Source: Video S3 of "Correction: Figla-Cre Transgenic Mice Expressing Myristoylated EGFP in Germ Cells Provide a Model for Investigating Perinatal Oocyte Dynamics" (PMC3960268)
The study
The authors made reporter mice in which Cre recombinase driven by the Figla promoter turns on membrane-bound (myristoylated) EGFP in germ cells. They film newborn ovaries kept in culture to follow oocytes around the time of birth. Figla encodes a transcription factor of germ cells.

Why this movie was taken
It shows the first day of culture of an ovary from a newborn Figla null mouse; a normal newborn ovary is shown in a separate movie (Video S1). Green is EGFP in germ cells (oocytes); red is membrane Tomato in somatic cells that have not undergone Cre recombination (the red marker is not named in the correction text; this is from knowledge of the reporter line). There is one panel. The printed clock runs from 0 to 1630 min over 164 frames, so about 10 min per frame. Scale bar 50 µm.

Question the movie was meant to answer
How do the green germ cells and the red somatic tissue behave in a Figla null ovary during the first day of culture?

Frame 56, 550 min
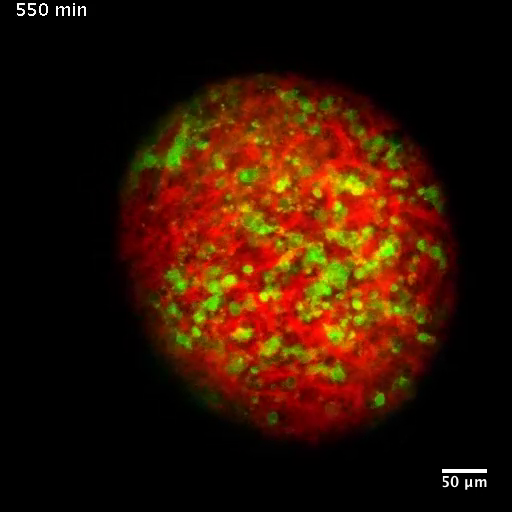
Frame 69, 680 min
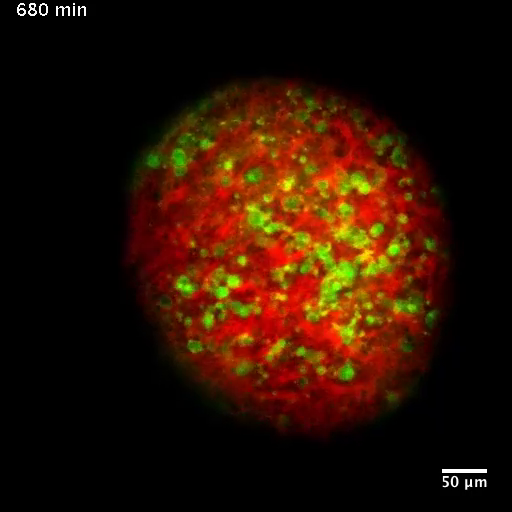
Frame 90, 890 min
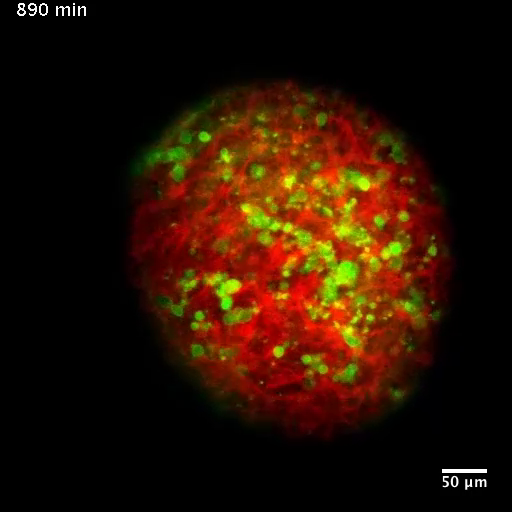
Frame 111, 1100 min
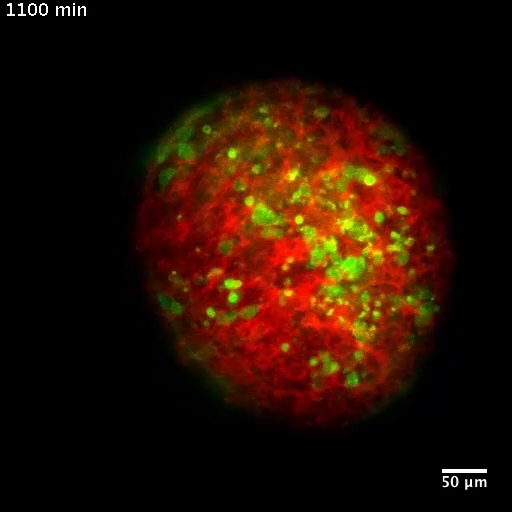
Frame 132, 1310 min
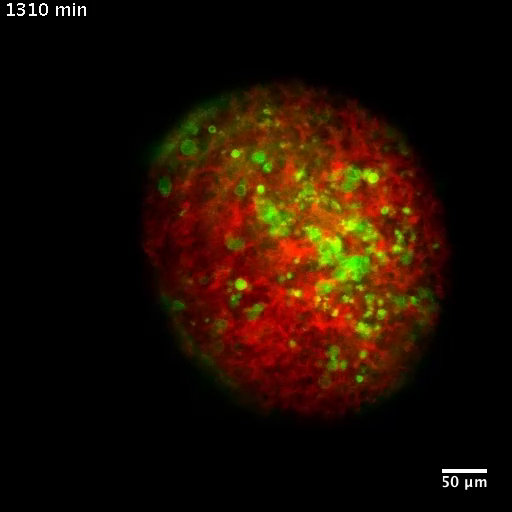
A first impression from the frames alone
Detached germ cells repeatedly join, separate and rejoin, and end as one sphere. Seen: separate round EGFP-positive cells at about 650-740 min gather into one mass by 860-880 min and show boundaries at 890-930 min. They form an elongated mass near 970 min, a doublet plus a round cell near 1020-1100 min, and finally one sphere by about 1280-1310 min. The surrounding Tomato-positive framework moves much less. Nest breakdown is normally described as separation (established), so repeated convergence is unexpected. Inference: residual intercellular bridges, germ-cell motility, being squeezed or gathered by one somatic cell, or one oocyte taking up its neighbours could each do this.

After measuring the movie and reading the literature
Clustered egg cells touch, part, and fade
In one group of egg cells in a flattened movie, outlines touch and part several times, but the single ball left at the end is smaller than one of the starting cells and no brighter, so it is not the sum of cells that joined.

The tests that would settle this finding could not be made. There are no z-stacks, so touching in the picture cannot be separated from overlap in depth, and my attempt to follow the upper cell (A) automatically through the crowded frames failed.

What can be seen, in one group of at least three green bodies in a Figla null ovary, is that outlines touch at 830-880 min, part slightly, stretch into one mass, become a doublet and a round cell, and leave one bright sphere from 1260 min. The sequence is real as an appearance. Tissue drift is about 1 px in the interval and there is no splice.

The claim that the cells end as one sphere is not supported. The measure that finds the joined mass, 426 px at frame 88 and 336 at 98, gives 78 px at frame 132. At half-maximum the sphere covers 95-104 px, less than A alone had earlier (136-179), and it is no brighter. Green in the group falls about five-fold, while bright peaks in the whole ovary fall only from 57 to 49. A faint lower remnant persists, and the sphere breaks up after 1450 min. So the sphere is probably not a sum (about 85%). It is likely cell A (about 65%), from position and in part from colour; but colour does not separate the cells in the first frames and shifts again late, so identity is inferred. Whether the lost cells died, were cleared or left the imaged depth is untested.

Nor do the cells gather from afar. Spacing is 16-19 px at first and 12-16 px later, and joining depends on the brightness cut-off. Against a pure projection account, touching pairs in this movie are 1.3-2.1 px closer than when apart, so some true contact is likely. The Methods give 10 µm z steps and the Results describe Z projections.

Contact changes are not special to this group: 6 of 81 nearby pairs here and 5 of 80 in the normal ovary under the stricter rule. At the lowest threshold the null ovary is higher (10 of 127 against 5 of 126), with one ovary of each kind, so no genotype claim is made.

The source text reports cyst breakdown and loss inside the gonad, not re-contact; no figure could be opened. A later 4D study reports frequent separation and re-connection in normal cultured ovaries, without cytoplasm mixing on attachment (PMC12796176). What is left as new is one Figla null example in projection. The finding is ordinary.

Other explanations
(a) Projection overlap or z shift as the main cause of the contact changes: about 35%. For: 10 µm z steps, cells about 10-14 µm, simultaneous swelling and shrinking. Against: local stretching at frames 93-102; 1.3-2.1 px closer spacing during contact. Cannot be tested without z-stacks.
(b) Some real contact and re-contact between oocytes: about 55%. For: the same stretching and spacing; described in normal ovary (PMC12796176). Against: small spacing change, threshold dependence. Compatible with the best explanation.
(c) The survivor engulfs debris or a neighbour: about 10%. For: the satellite beside the sphere disappears between frames 126 and 127; such uptake is published. Against: no gain in area (92 to 83 px) or disc green beyond earlier values (17.8k at 126, 19.5k at 128, but 19.6k at 122-124).
(d) Cell fusion: about 3%. For: continuous outline at frames 88 and 98, and weak colour identity. Against: separate outlines again at 103-118, no final gain in size.
(e) Gathering or removal by one somatic or phagocytic cell: about 15% for removal, less for gathering. For: mobile phagocytes are reported in null ovaries. Against: no red cell moving with the group was recognised in the red-only crops; this was by eye and not tracked.

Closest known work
Nearest, opened: PMC12796176. 4D imaging of cultured normal mouse ovaries with mGFP oocytes and mTomato soma: attached oocytes separated and joined others, "separation and re-connection events were frequently observed"; 100 traced attachments gave no cytoplasm mixing; survivors take up debris and grow. Same: perinatal stage, reporter type, temporary attachments, loss of neighbours. Different: normal genotype and 3D tracking. Left as new here: only that similar contact changes appear in one Figla null ovary, in projection, in a group whose last body does not grow.

PMC13226715 (passages opened): degeneration within clusters and separation of germ cells in cultured ovary. Different: normal genotype.
PMC3882233 (opened): source article; loss inside the gonad.
PMC8249907 (abstract opening only): Tex14 mutant cysts.
PMC11652221 (Levy 2024, known from its citation in PMC13226715): motility versus bridges; not in the open collection.

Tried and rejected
- Colour as proof of identity: dropped; background-corrected values overlap at frames 66-76 and fall at 138-146.
- Automatic tracking of A: failed at frames 88-110.
- "Constant spacing": narrowed to a modest fall of 3-7 px.
- "Most cells died": narrowed to loss of green signal in one group.
- Three-Gaussian fit: its B slid onto C at frames 68-84; distances discarded, total green kept.
- Automatic scale bar: returned 16 and 11 px, discarded.
- First crop: off target.
- Drift or splice: tested, not the cause.
- Figures and Video S2: not available.

